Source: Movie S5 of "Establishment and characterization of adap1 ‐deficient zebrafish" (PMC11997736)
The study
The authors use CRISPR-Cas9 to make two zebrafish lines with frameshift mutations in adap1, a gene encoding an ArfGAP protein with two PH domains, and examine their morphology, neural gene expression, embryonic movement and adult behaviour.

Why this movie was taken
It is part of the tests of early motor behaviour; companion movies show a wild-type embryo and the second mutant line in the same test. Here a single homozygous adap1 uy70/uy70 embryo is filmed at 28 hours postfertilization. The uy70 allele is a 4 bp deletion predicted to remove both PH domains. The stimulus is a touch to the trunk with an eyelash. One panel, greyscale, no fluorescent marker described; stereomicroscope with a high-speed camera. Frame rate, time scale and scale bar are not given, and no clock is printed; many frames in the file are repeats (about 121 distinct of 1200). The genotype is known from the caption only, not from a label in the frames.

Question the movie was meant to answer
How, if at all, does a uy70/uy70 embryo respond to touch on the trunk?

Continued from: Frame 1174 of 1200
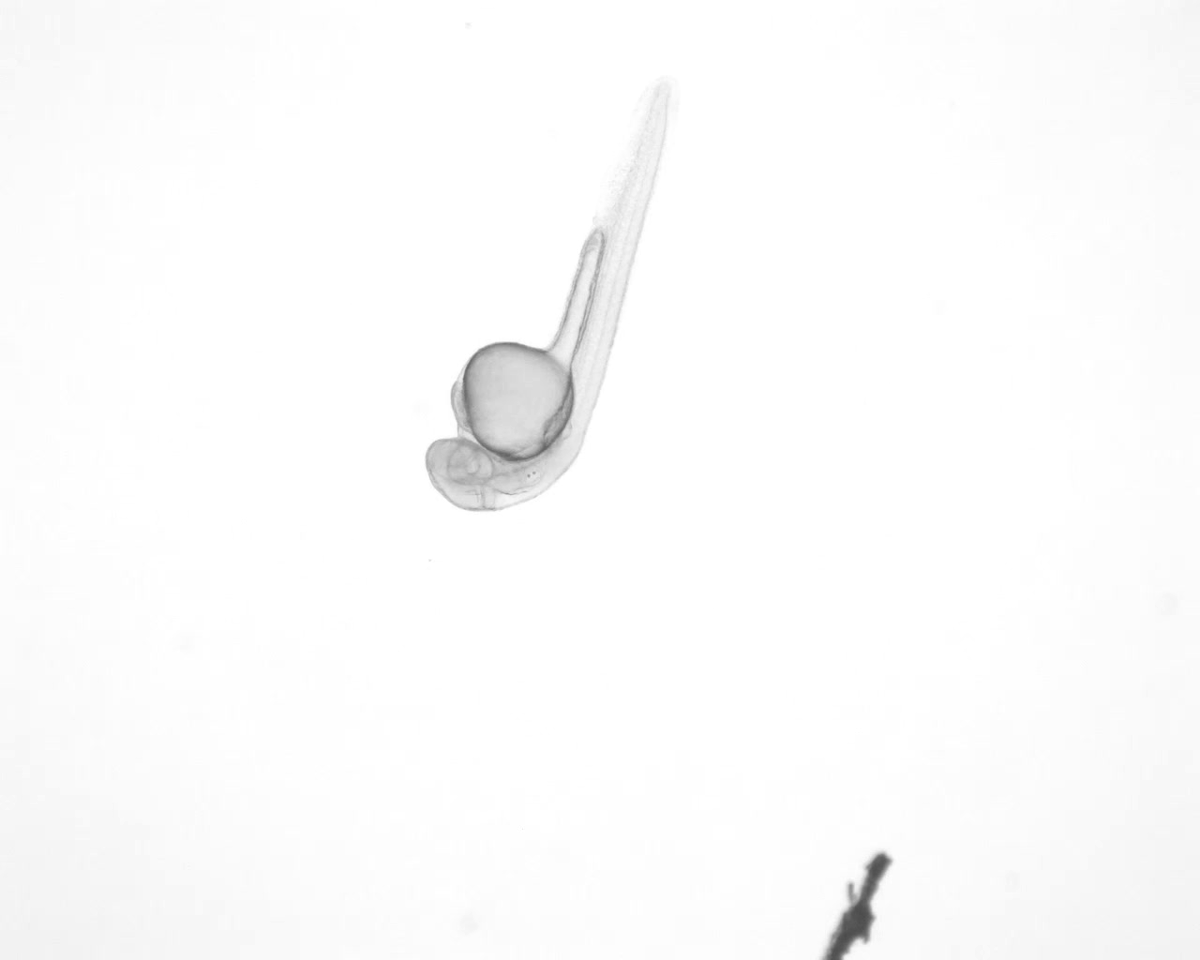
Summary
In wild-type embryos, touch excites Rohon-Beard endings in the trunk skin, and spinal and hindbrain circuits drive motor neurons and trunk muscle. This uy70/uy70 embryo lies still from frame 1, even as the eyelash reaches the skin edge around 229–307. A small push is visible by 429. The head then swings and the trunk curves by 454, and the body rolls and folds until tail meets head by about 465. That fold exceeds anything the nearly stationary eyelash could cause, so it is active contraction. The fold unwinds from front to back: by 484 only the tail is still hooked, in the same sense as the fold, which gives a passing S shape with the flexed head. The hook opens abruptly by about 505 and slowly through about 874, never crossing to the other side, probably as muscle relaxes and the notochord and stretched tissues recoil.

The embryo travels only about a tenth of its body length, but its head-tail direction nearly reverses. It then stays quiet while the eyelash leaves, apart from a slight drift probably caused by water. The circuit thus fires one strong response and returns to rest.

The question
The embryo responds to trunk touch with one strong whole-body bend and a large reorientation, then relaxes without a visible opposite bend or swimming. The movie answers clearly whether this embryo responds: frames 1–405 give a still baseline, 429–465 show push and fold, and 475–511 show the bend moving tailward and opening. It answers only partly how well. In the companion movies, the wild-type embryo makes a similar first fold and then a clear bend to the opposite side, moving roughly 0.7 body length; the uy71 embryo also bends the other way and moves roughly 0.3. The missing opposite bend here is therefore not shared by both mutant lines and is not evidence of a mutant effect. Touch-evoked swimming is only just starting at this age (about 28 hours in PMC4179717), and here the eyelash stays across the trunk, so age, obstruction or chance could explain it. Few distinct images and no time scale leave latency, speed and rapid beats unmeasured, and contact force is unknown. A coincident spontaneous coil is unlikely but not excluded. The genotype is known only from the caption, and judging normality needs more embryos.

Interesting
1. The embryo turns nearly end for end and lands on its other flank: the back faces the eyelash before and after, although head and tail swap ends. A left-right bend in an embryo lying on its side could tip it over. The wild-type and uy71 embryos also roll during the bend but settle back on their original flank, after an opposite bend that this embryo lacks; that bend might help right the body. The flip is near certain, its mechanism a guess. Simultaneous top and side high-speed views would test it.

2. Grazing evokes nothing, whereas the push precedes the bend, and later contact evokes no second bend. This could reflect a force threshold, then weak contact or a refractory circuit. I have low confidence in any mutant effect. Calibrated, repeated touches in mutant and wild-type siblings, with Rohon-Beard calcium imaging, would separate these.

3. The eye shows no obvious dark pigment, although wild-type retinal pigment usually begins to appear around 24 hours. The companion wild-type embryo looks equally pale, while the uy71 embryo has darker eyes and pigment cells along the trunk. Loss of pigment is therefore probably not caused by the uy70 mutation; pigment-blocking treatment, strain background or a difference in stage between clutches could explain it. A stage difference would also matter for comparing swimming. Rearing records and staged, untreated siblings would decide.

